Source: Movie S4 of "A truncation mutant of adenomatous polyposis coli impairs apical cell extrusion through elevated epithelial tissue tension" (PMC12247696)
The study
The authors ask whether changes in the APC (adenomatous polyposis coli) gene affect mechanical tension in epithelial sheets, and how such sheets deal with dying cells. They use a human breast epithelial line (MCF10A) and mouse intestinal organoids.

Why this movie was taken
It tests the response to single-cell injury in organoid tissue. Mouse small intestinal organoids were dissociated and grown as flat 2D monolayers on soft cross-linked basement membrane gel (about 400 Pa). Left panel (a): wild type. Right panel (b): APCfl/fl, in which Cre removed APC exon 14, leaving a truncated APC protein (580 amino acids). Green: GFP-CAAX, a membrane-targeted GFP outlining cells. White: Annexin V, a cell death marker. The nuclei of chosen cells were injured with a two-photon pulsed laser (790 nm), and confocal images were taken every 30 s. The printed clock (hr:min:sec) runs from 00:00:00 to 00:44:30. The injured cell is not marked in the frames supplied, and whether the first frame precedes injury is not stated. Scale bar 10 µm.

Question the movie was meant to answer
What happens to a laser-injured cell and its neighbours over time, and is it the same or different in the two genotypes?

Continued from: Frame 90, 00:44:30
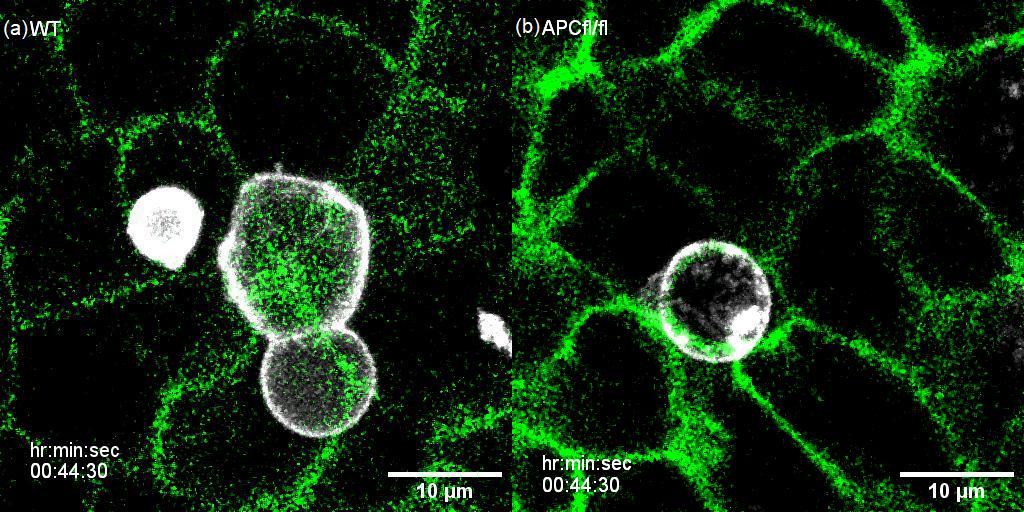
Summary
A living epithelium keeps its barrier when a cell dies because neighbours stay attached, take up its space and close beneath it. Here one probable injured cell per sheet swelled within the first minute and rounded by 00:02:00. The wild-type cell then constricted while its neighbours widened: the GFP-poor opening inside its outline fell from about 135 µm² at 00:02:00 to 75 µm² at 00:05:00, about 10 µm² at 00:08:30 and nothing measurable by about 00:10:00. By 00:14:30 neighbour borders met inside its 14 µm Annexin V ring, so the body lay over a closed base. The APCfl/fl opening narrowed from about 110 µm² to 60 µm² by 00:14:30 and then stalled, with borders stopping at its edge.

The mutant cell exposed phosphatidylserine slightly first (about 00:05:00, against 00:07:00), and rings nearly enclosed both by 00:14:30. From 00:15:30 the wild-type cell showed a bleb that never retracted. From about 00:20:30 labelling strengthened while shapes barely changed. Neither cell was shed by 00:44:30, and no gap appeared. Myosin was not imaged, so the forces are inferred.

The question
The early response is the same in both genotypes: the injured cell swells, rounds and exposes phosphatidylserine while neighbours stay joined (00:01:00, 00:02:00, 00:08:30). The outcome differs. Wild-type neighbours close beneath the dying cell and extrude it within about ten minutes (00:05:00, 00:08:30, 00:14:30). The APCfl/fl cell dies in place, its outline still open at 00:14:30, 00:26:30 and 00:44:30, although its Annexin V labelling is as strong. This fits failed or stalled extrusion with truncated APC. In the study's MCF10A movie, wild-type junctions likewise meet across the Annexin V-labelled body, while the APC-truncated cell's outline stays open. Limits remain: the section does not give the direction of extrusion, the targets are unmarked, and one cell per genotype cannot separate APC from injury dose or cell variation.

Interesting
First, death signalling and closure come apart: the mutant cell labels with Annexin V as strongly as the wild type, yet its neighbours do not close. The defect therefore probably lies in neighbour or sheet mechanics rather than in death itself; moderate confidence. Mix wild-type and mutant cells and injure each type among the other, imaging myosin in z-stacks.

Second, the wild-type bleb is already about 8 µm wide when Annexin V first reveals it, and persists for about 29 minutes. Blebs usually retract as a cortex rebuilds (PMC4632591), so this cell probably lost that ability. I am confident of the persistence, less of the cause; image F-actin and myosin in repeated injuries.

Third, Annexin V labels an internal mesh in the mutant, with a bright patch that grows until the end, but mainly the rim in wild type. The mutant membrane may have ruptured, suggesting a more necrotic death, or its surface may be folded. Confidence is low. Add a membrane-impermeant DNA dye and a caspase reporter, with matched laser dose.

